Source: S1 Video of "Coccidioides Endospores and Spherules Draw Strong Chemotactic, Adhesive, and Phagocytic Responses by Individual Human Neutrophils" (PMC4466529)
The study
The authors use two facing micropipettes to set up one-on-one encounters between single, initially quiescent human neutrophils and single fungal particles, so that responses at a distance and on contact can be examined separately, without the cell sticking to a surface.

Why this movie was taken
It combines three example experiments, apparently played one after another (a title card reads "Example 1"). In each, a neutrophil is held by gentle suction at the tip of a pipette above the chamber bottom. A thimerosal-inactivated C. posadasii endospore (endospores are about 2-7 µm) is manoeuvred with an opposing pipette to positions near the cell, and is eventually handed over to it. The buffer contains 10% untreated autologous serum; room temperature. Transmitted-light video, 63x objective, no fluorescent markers. Sped up about 90 times; no clock is printed. Scale bar 10 µm.

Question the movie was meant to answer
Does the neutrophil's shape change while an endospore is nearby but not touching, does any change relate to the endospore's position, and what happens after the endospore is handed over?

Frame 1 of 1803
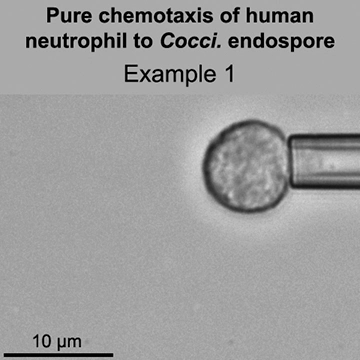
The neutrophil is at rest: its actin-rich cortex holds it under even tension, so it forms a smooth sphere a little over 8 µm across, packed with granules and showing no pseudopod. Light suction grips only a small patch of its surface at the pipette mouth, and the rest of the membrane, much of it normally stored in folds and microvilli, is free to deform in any direction. No endospore is in view yet, so this is the baseline, and it suggests that neither the holding pipette nor the 10% serum has visibly activated the cell.

Neutrophils are known to read chemoattractants through G-protein-coupled receptors and to assemble actin on the side facing the source. Serum probably supplies the signal here: complement activated on the endospore wall would release the diffusible fragment C5a, while C3b-derived fragments and antibody stay on the wall as opsonins. The spore is inactivated, so active secretion by living fungus is unlikely, although material leaching from its wall remains possible.

Because the held cell cannot crawl, any directional sensing should appear as a protrusion toward the spore. Moving the spore tests whether that protrusion follows it, and handing it over tests contact-triggered phagocytosis through complement, Fc or fungal-recognition receptors.

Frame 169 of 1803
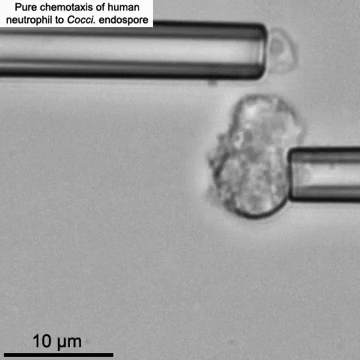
The neutrophil has left its resting state and is now chemotaxing toward the endospore without touching it. With the spore about 13 µm away, the facing cortex only ruffled weakly. Once the operator brought the spore to about 7 µm, the ruffles grew into a pseudopod about 7 µm long, its tip coming within about 1-2 µm of the spore. After the spore was moved to the cell's flank, this front was at first left pointing at the spore's old position. A ruffle then rose on the newly facing cortex while the old front was still extended. The old front drew back to a ruffled patch as the new one became a broad pseudopod, which ends about 2 µm short of the spore.

The cell therefore re-reads direction continuously, and its response strengthens with proximity. A diffusible gradient, probably complement C5a, would reach receptors over the whole membrane. Gβγ, PI3K and Rac signalling would then drive Arp2/3 actin assembly where occupancy is highest, while the old front, losing its stimulus, disassembles. Competition for actin and membrane may help keep one front dominant. The change of direction argues against a fixed internal polarity, though this sequence alone does not exclude an effect of the pipette itself.

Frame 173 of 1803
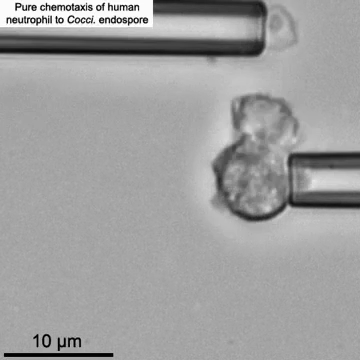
The neutrophil keeps its front aimed at the endospore while the rest of the cell returns toward rest. The gap to the spore has widened from about 2 to 4 µm because the operator pulled the spore away. The pseudopod has not retracted, and its rim still carries thin, angular ruffles, a sign that actin is probably still assembling there. It has not visibly lengthened toward the spore yet.

Behind this front, the body has rounded up and a neck now separates it from the pseudopod. Myosin II-driven cortical tension is probably pulling the body back toward a sphere, while the actin-dense pseudopod resists. On the flank that faced the spore's first position, the ragged ruffles have shrunk to a small peak and a faint remnant below it, supporting the idea that the old front is losing out. With only a few frames elapsed, the surviving pseudopod could reflect either continued chemoattractant signalling or the slower turnover of actin already built.

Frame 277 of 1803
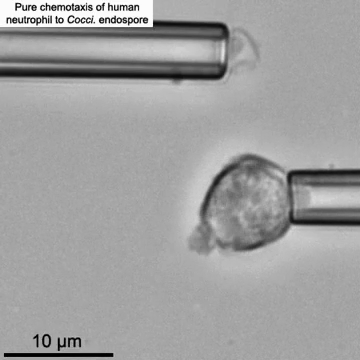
The neutrophil has now reversed its front once and is giving up the second one, so its polarity stays tied to the endospore's position. While the spore remained on the first side, the pseudopod persisted with a ruffled, two-lobed rim. This favours continued signalling over the slow turnover of old actin that I left open earlier. When the spore was moved to the opposite side, the old front broadened into the body and was absorbed. The cell became nearly spherical, with only a small ruffle on its new spore-facing side, which grew into a pseudopod about 4 µm long.

The spore is now back on the original side, about 8 µm away, and this pseudopod has shrunk to a small tuft. The opposite cortex bulges slightly, possibly an early new front, but shows no clear ruffles.

Probably, receptor signalling decays where attractant falls, Arp2/3 assembly stops, and cortical tension recovers the membrane and cytoplasm for reuse. A reversal with the holding pipette still on the same flank argues against suction setting the direction.

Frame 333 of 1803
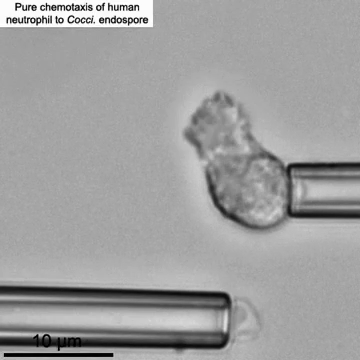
The neutrophil has completed a second reversal: the slight bulge I flagged earlier was indeed the start of a new front. The cortex facing the endospore first ruffled into a low cap while the old tuft was still shrinking on the opposite side, so the two fronts briefly coexisted. The cap then grew into a pseudopod about 6 µm long, stopping several micrometres short of the spore, and the old front disappeared. This repeat at a distance strengthens the case for a diffusible cue, probably C5a, steering actin assembly.

As the front extended, the body became smaller and rounder behind a neck, so cytoplasm moved forward, probably pushed by myosin-driven cortical tension into the space that actin assembly opened.

The spore has just been moved back to the opposite side, about 6 µm away. The pseudopod still points to its former position with a ruffled rim, and the newly facing cortex is smooth. This lag is probably set inside the cell, by receptor signalling and actin turnover: a C5a cloud around a particle this small is calculated to form or disperse within seconds, whereas neutrophils typically take about a minute to begin a pseudopod (PMC5445147).

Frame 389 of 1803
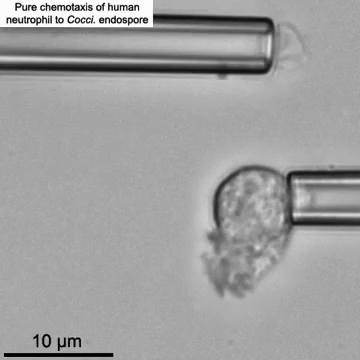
The neutrophil has reversed its front a third time, and the operator has now moved the endospore back to the opposite side. The cell first began to ruffle faintly on its spore-facing flank while the old pseudopod was still extended. It then collapsed that pseudopod quickly to a small, clear tuft and rounded up as a thin cap spread on the new side. The cap looked largely free of granules, as expected if a dense actin mesh excludes organelles. It grew more slowly into a necked pseudopod about 6 µm long, coming within roughly 2 µm of the spore without visibly touching it.

The fast loss of the old front probably combines actin disassembly with cortical tension, returning membrane and cytoplasm for the new one. Repeated reversals also suggest that receptor signalling recovers rather than being desensitised.

With the spore now about 9 µm away, the stranded front has become broader and more jagged, but the newly facing cortex is still smooth: the same lag as before.

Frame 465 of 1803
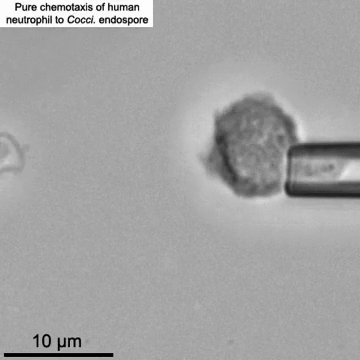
The neutrophil reversed its front a fourth time, then nearly returned to rest once the endospore was taken away. Its stranded pseudopod collapsed into the body as a clear, ruffled cap spread on the newly facing cortex, and this cap grew into a necked pseudopod about 6 µm long. With the spore out of view, the front shrank to a jagged tuft, then to a tiny remnant on a nearly round cell. As it fell, a smooth, granule-filled lobe swelled beside the pipette mouth and was then absorbed. Without ruffles it looks like recovered cytoplasm, or a shift of the cell on its hold, and not a competing front. Competition is therefore probably not required: sustained actin assembly seems to depend on continuing receptor input, and cortical tension recovers the cell when that input falls.

The spore has now reappeared about 16 µm away, opposite the holding pipette, and a pointed ruffle about 2 µm long faces it. Weaker ruffles elsewhere on the cortex suggest that polarity is only beginning to focus, perhaps in a shallow gradient. The membrane tongue inside the pipette lengthened from about 2 to 5 µm as the front was lost, which could reflect a softer cortex or stronger suction.

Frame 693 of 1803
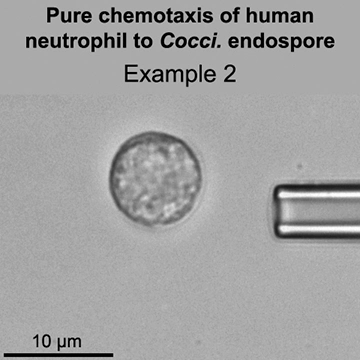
The first neutrophil went from chemotaxis to phagocytosis, and a second, resting neutrophil now begins Example 2. With the endospore about 5-6 µm away, the first cell's tentative polarity focused into a ruffled front on the spore-facing side. The operator then brought the spore to about 2 µm, and the front advanced as a broad, ragged lobe that met it. After handover, the spore sat at the tip of this long, rough pseudopod. The cell then shortened as the spore sank into its front lobe, and ended nearly round with a clear, spore-sized body inside and only small ruffles, so internalisation looks complete.

Opsonin receptors for C3b fragments or antibody probably turned a distance-guided front into a phagocytic cup, then cortical tension drew the phagosome inward. The membrane tongue in the pipette had already shortened from about 3.6 to 2 µm as the front reached the spore, and was about 1.5 µm during uptake. This is consistent with tension rising when the front extends, though weaker suction would do the same.

The new neutrophil is smooth, spherical, about 8.4 µm across and not yet held, giving a fresh quiescent baseline without suction.

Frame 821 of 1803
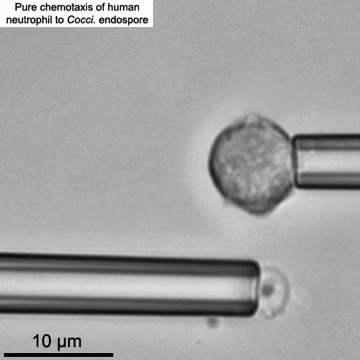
The second neutrophil also chemotaxes without touching the endospore, so steering at a distance is not peculiar to the first cell. Held, with the spore about 12 µm away, it stayed smooth. With the spore brought to about 5 µm, a thick cap formed on the facing flank and split into two ruffles. One faded and the other grew into a pseudopod aimed about 30° to one side of the spore. This front reached about 4 µm and still pointed the same way after the spore was moved to another flank. The cell then replaced it with a broad pseudopod on that flank, leaving a small remnant of the old front. With the spore now on the opposite flank, about 4-5 µm away, this second pseudopod has shrunk to a tuft while the facing cortex rises into a low, pointed bulge, probably the next front.

The off-axis first front suggests that the cue selects a region of cortex, while chance and competition between ruffles decide where within it a pseudopod grows. The body shrank slightly when that pseudopod was extended and has regained its size, consistent with cytoplasm and membrane being recycled between fronts. Fronts forming on several sides of one fixed hold further weaken suction as the directional cue. A diffusible attractant, probably C5a, remains the best explanation, with actin assembly fading where receptor input falls.

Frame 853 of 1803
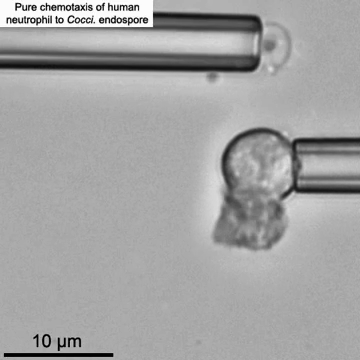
The second neutrophil has completed another reversal: the low bulge I called the probable next front did become one. As the remnant on the opposite flank faded, the new pseudopod first grew off-centre, close to the holding pipette. The endospore also lay slightly to that side, so this fits sensing of its direction. The front then widened across the facing flank to about 5 µm long and 6-7 µm wide, without reaching the spore.

The body shrank from nearly 8 to about 6.5 µm across and is smooth and round behind a neck. Cytoplasm has evidently moved into the front, probably driven by myosin II tension behind an Arp2/3-built, actin-rich edge.

The operator then drew the spore away and placed it on the opposite side, about 5 µm off. The front still points to the old position, and one corner has fanned away from the pipette. That could be residual ruffling or a brief response to the passing spore. The newly facing cortex remains smooth, the same lag as in the first cell.

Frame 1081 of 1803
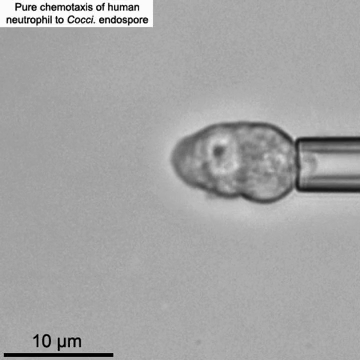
The second neutrophil has gone from chemotaxis to engulfment. Before handover, it rebuilt its front on alternating flanks three more times, each time facing the endospore without touching it, so its sensing had not become desensitised. The operator then took the spore out of view, and the stranded front collapsed to a low ruffled cap with no rival front, as in the first cell. The rounded-up cell then received the spore on the side opposite the pipette, and contact replaced distance as the cue: ruffles spread over the body and rose around the spore, so engulfment needed no ready-made front at that site.

The spore was drawn about 2 µm inward early on, while the cell advanced around it and formed a cone with a ruffled collar beyond it. That collar has now become a smooth, granule-poor lobe about 3 µm long, and a continuous outline surrounds the spore, so the cup has probably closed. C3b-fragment or Fc receptors probably drove actin assembly along the spore wall, with the remaining actin filling the lobe.

Unlike in the first cell, the spore still sits in the front half and the cell remains elongated, about 11 µm long, so rounding is unfinished. The membrane tongue in the pipette reappeared when the chemotactic front collapsed, nearly vanished while the lobe was longest, and is now about 1.7 µm. It may therefore follow cortical tension, though changes in suction would look the same.

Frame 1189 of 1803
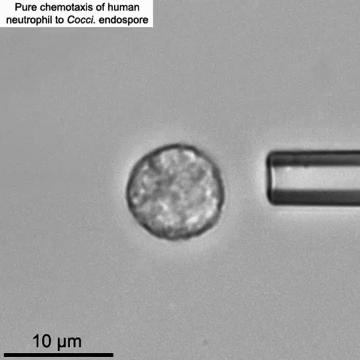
The second neutrophil has finished engulfment, rounded up and been released, and a third, resting neutrophil now opens Example 3. The second cell's clear front lobe collapsed first into a short, ruffled tip, making the cell teardrop-shaped, and then into a small ruffle on a nearly spherical body about 8.5 µm across. The spore moved less than 1 µm toward the pipette and still lies in the front half. Rounding therefore came mostly from withdrawal of the lobe ahead of the spore and less from transport of the phagosome. Once the cup had closed, actin assembly in the lobe probably stopped, and cortical tension recovered its contents.

The operator then let the cell go. Freed from the pipette, it stayed round and nearly smooth, with the spore still inside near one edge as the cell turned. The rounded shape is therefore maintained by the cell's own cortex and does not depend on the hold, and the spore is carried inside it.

The new neutrophil is unheld, spherical, granular and about 8.9 µm across, with no pseudopod: another quiescent baseline, although most of its title section is one repeated image, so its steadiness over time is untested.

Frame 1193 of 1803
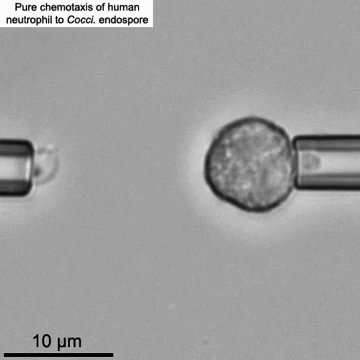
The third neutrophil is now held but still essentially quiescent, even though an endospore sits about 13 µm away on the side opposite the pipette. It remains granular and nearly round, about 8.3-8.7 µm across, with no pseudopod, ruffled cap or granule-poor front. Gentle suction has drawn a membrane tongue about 2 µm into the pipette, which the cell can supply by unfolding stored membrane while its cortex keeps the rest round. As in the earlier cells, being held has not by itself triggered a front.

The only departure from a sphere is a shallow flattening on the lower spore-facing flank. This could be the first local change in cortical actin or tension, but handling could also cause it, and the frames seem to include a cut. Probably too little C5a has reached the cell at this distance, or it has had too little time to respond; the first cell ruffled with its spore about 12 µm away, so a response here is plausible.

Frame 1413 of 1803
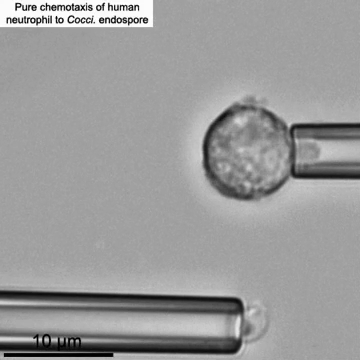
The third neutrophil is a chemotaxing cell too, and it is now between fronts. While the endospore stayed about 13 µm away, the cell stayed quiescent and the shallow flattening I noted rounded out, so it was not the start of a front. When the spore was brought to about 7-8 µm, the flank facing it ruffled into a small tuft that became a broader cap. Once the spore was moved close to a side flank, the cell built a necked pseudopod about 5 µm long there, beginning near the pipette, while the operator backed the spore away ahead of it so that it ended short of contact. It reversed when the spore crossed over: remnants of the old front and ruffles of the new one coexisted before the new one grew to about 5 µm.

The spore has since been returned to the earlier side, about 9 µm away. The stranded pseudopod collapsed to a tiny tuft and the cell is nearly round, its body back to its resting size as the contents were recovered. The newly facing cortex is only slightly roughened. The old front fell before a rival had grown, so loss of receptor input, probably from falling C5a, may suffice to stop Arp2/3 assembly and let cortical tension take over. A response that begins only at the shorter distance fits a short-range cue: in similar experiments, recognition was generally limited to 1-2 cell diameters (PMC5445147).

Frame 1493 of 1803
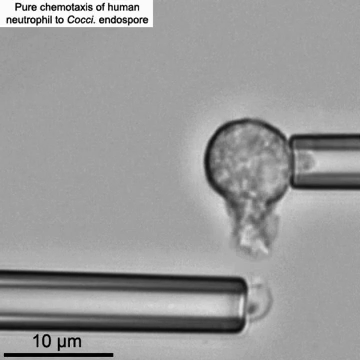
The third neutrophil has re-aimed at the endospore, but it discarded a first attempt before the present front grew. With the spore about 8-9 µm from the body, the facing cortex ruffled off-centre, near the holding pipette, as the old tuft vanished. This became a ragged pseudopod about 4 µm long that slanted past the spore, then shrank to a stub although the spore stayed on that flank. Once the spore was brought to about 4 µm away, a pointed ruffle rose closer to its direction and grew quickly into a necked pseudopod about 5 µm long, ending roughly 2 µm short of contact. The body meanwhile shrank from about 8.5 to 7.7 µm as its contents moved forward.

A front can therefore collapse without the spore switching sides. At the larger distance, a shallow, noisy C5a gradient probably gave poor aim and weak Rac–Arp2/3 feedback; the nearer source then sharpened both. Chance flow disturbing the gradient, or spontaneous protrusion–retraction cycles, could also contribute.

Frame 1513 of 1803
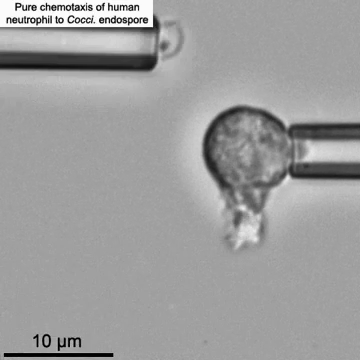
The third neutrophil finished extending its front toward the endospore and now has that front stranded again, because the operator has just moved the spore to the opposite side, about 6-7 µm from the body. Before this, the pseudopod narrowed and lengthened from about 5 to 6-7 µm, coming within roughly 1-2 µm of the spore without clear contact. It then shortened slightly while the spore was still nearby, so extension had probably reached a balance between actin assembly at the tip and its disassembly and tension behind.

The tip is jagged and granule-poor, suggesting a dense actin mesh. A sharp, rounded boundary now divides it from the granular body, probably where cortical tension resists further flow of cytoplasm forward. The membrane tongue in the pipette shortened from about 2 to 1.4 µm, consistent with higher tension or weaker suction.

The newly facing cortex is still smooth because the spore has only just arrived. A C5a cloud should settle there within seconds (PMC5445147), so the wait is more likely for new Rac-Arp2/3 signalling and actin assembly than for the gradient.

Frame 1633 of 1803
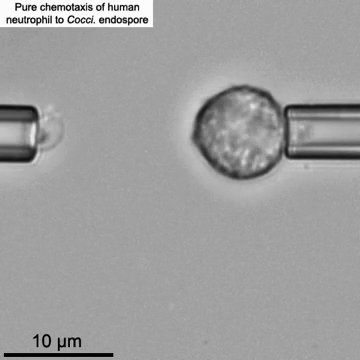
The third neutrophil reversed once more and has now almost returned to its resting shape, probably because the distant endospore supplies too little signal to sustain a front. With the spore still on the opposite side, the cell spread a granule-poor, ruffled cap toward it while the old pseudopod collapsed to a tuft. The cap then grew into a pseudopod about 5 µm long as that tuft faded.

The operator then moved the spore about 12-13 µm away, opposite the holding pipette. The stranded front shrank to a stub, then a wisp, and vanished with no visible rival, as in the first cell. This again suggests that Arp2/3 actin assembly needs continuing receptor input, probably from C5a, and that cortical tension recovers the body to about 8-8.5 µm.

A peak under 1 µm high now rises on the spore-facing cortex. It may be a first response to a weak, shallow gradient, but it is too small to call a front.

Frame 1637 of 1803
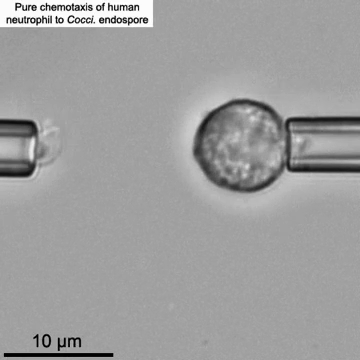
The third neutrophil stays almost at rest, and its tentative response to the distant endospore has not grown. The small peak on the spore-facing cortex is still there but looks blunter, now a low thickening well under 1 µm high, while the body remains round, granular and about 8.5 µm across. Cell and spore have shifted together by just over 1 µm, so the spore's distance (about 12 µm) and direction are essentially unchanged; this was a joint displacement of both pipettes or the view, not movement by the cell.

Over so few frames the blunting could be normal ruffle flicker or a slight change of focus. It is at least consistent with a weak, shallow C5a gradient that starts small bursts of Arp2/3 actin assembly without the Rac feedback needed to sustain a front against cortical tension. The membrane tongue in the pipette is about the same length, so there is no clear sign of a change in that tension.

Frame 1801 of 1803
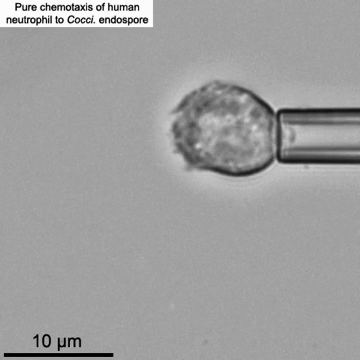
The third neutrophil has gone from near-rest to phagocytosis, but its cortex has not settled. The operator brought the endospore up quickly and pressed it to an almost smooth, round cell, so uptake began without a ready-made front. After handover, the spore first stuck to the surface, and a thin process rose along one side of it before the cell covered it on both sides. The spore then sat within a lobe at the end of the cell opposite the pipette, behind a neck. The lobe merged with the body into a cone with a ruffled tip, and the cell shortened quickly to a rounder shape. No spore remains outside and a paler area lay within the granular body, so uptake is probably complete, although cup closure cannot be resolved. C3b-fragment or Fc receptors probably drove actin around the spore, and cortical tension then drew it inward.

Since rounding up, ruffles have kept changing across the spore-entry side, and the cell, about 9.6 by 8.6 µm, is rougher than the first two after engulfment. No necked pseudopod has formed, as expected if engulfment removed the external source. Leftover C5a should lose its gradient within seconds (PMC5445147), so continuing phagosomal receptor signalling is the likelier cause of this scattered actin assembly. Across all three cells, directed fronts appeared before contact and engulfment followed handover.

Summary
Human neutrophils turn an outside chemical cue into local actin assembly, while cortical tension restores the sphere wherever that cue fades. Each of the three cells began round and smooth (frames 1, 693, 1189). With an endospore about 13 µm away they stayed smooth or only ruffled; with it within about 8 µm, the facing cortex grew a pseudopod about 4-7 µm long. When the spore was moved, this front stayed briefly aimed at the old position (frames 389, 853, 1513), then collapsed as a new one grew toward the spore. Moving the spore far away made the front collapse in all three cells (by frames 465, 993, 1633). After handover, the first and second cells enclosed the spore and rounded up (by frames 693 and 1125), and the second stayed round when released from the pipette. The third probably took up its spore too but was still ruffling at frame 1801.

The likely cue is complement C5a, acting through Gβγ, PI3K, Rac and Arp2/3; surface C3b fragments or antibody would then drive phagocytosis. No molecule was imaged. Times are frame numbers because no clock is printed.

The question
Yes: the neutrophil changes shape before contact, and its front follows the endospore. In all three cells, pseudopods formed on the spore-facing side and were replaced after the spore moved, repeatedly and on several sides of one fixed hold (frames 65-465, 753-1001, 1205-1633). Aim was not perfect: the second cell's first front pointed about 30° off (773), and the third cell dropped a slanted front (1441-1457). Fronts stopped short of the spore (169, 1493) and shrank when it was taken far away. After handover, engulfment followed (573-693, 1001-1125; probable at 1801), even when the cell was nearly smooth on contact (1645).

The movie answers the question clearly for these three cells. It does not identify the attractant. In companion movies from the same study made with heat-treated serum, an endospore or spherule held a few micrometres away left the cell round until contact, which argues against flow or handling and for a heat-labile serum cue. In related single-cell work the response required serum and was mainly mediated by C5a (PMC5445147). Cup closure is inferred in transmitted light.

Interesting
1. Fronts collapsed without a visible rival front when the spore was far away (465, 993, 1633). Sustained actin assembly may need continuing receptor input, with competition only helping. A C5a cloud should disperse within seconds (PMC5445147), so the delay before collapse probably belongs to the cell. I am fairly confident of the collapse, less of the cause. Test: block C5aR1, or remove a pipette-delivered C5a source, while imaging Rac activity and F-actin.

2. The cell body shrank and rounded behind a neck as fronts grew (853, 1493, 1513), and the membrane tongue in the pipette tended to be short when fronts were extended and longer when they collapsed (433-465, 989-997, 1493-1513). Myosin II may push cytoplasm forward while tension rises with the front. The shape change is clear; the mechanism is a guess, because suction is not reported. Test: inhibit myosin II or ROCK, and measure cortical tension by calibrated aspiration.

3. The third cell kept ruffling over the entry side after probable uptake (1801), unlike the smoother first two cells. Phagosomal signalling could sustain this, or the movie may simply end too early. I have low confidence. Test: record longer, with F-actin and phagosome-closure reporters, and wash out the chamber after uptake.

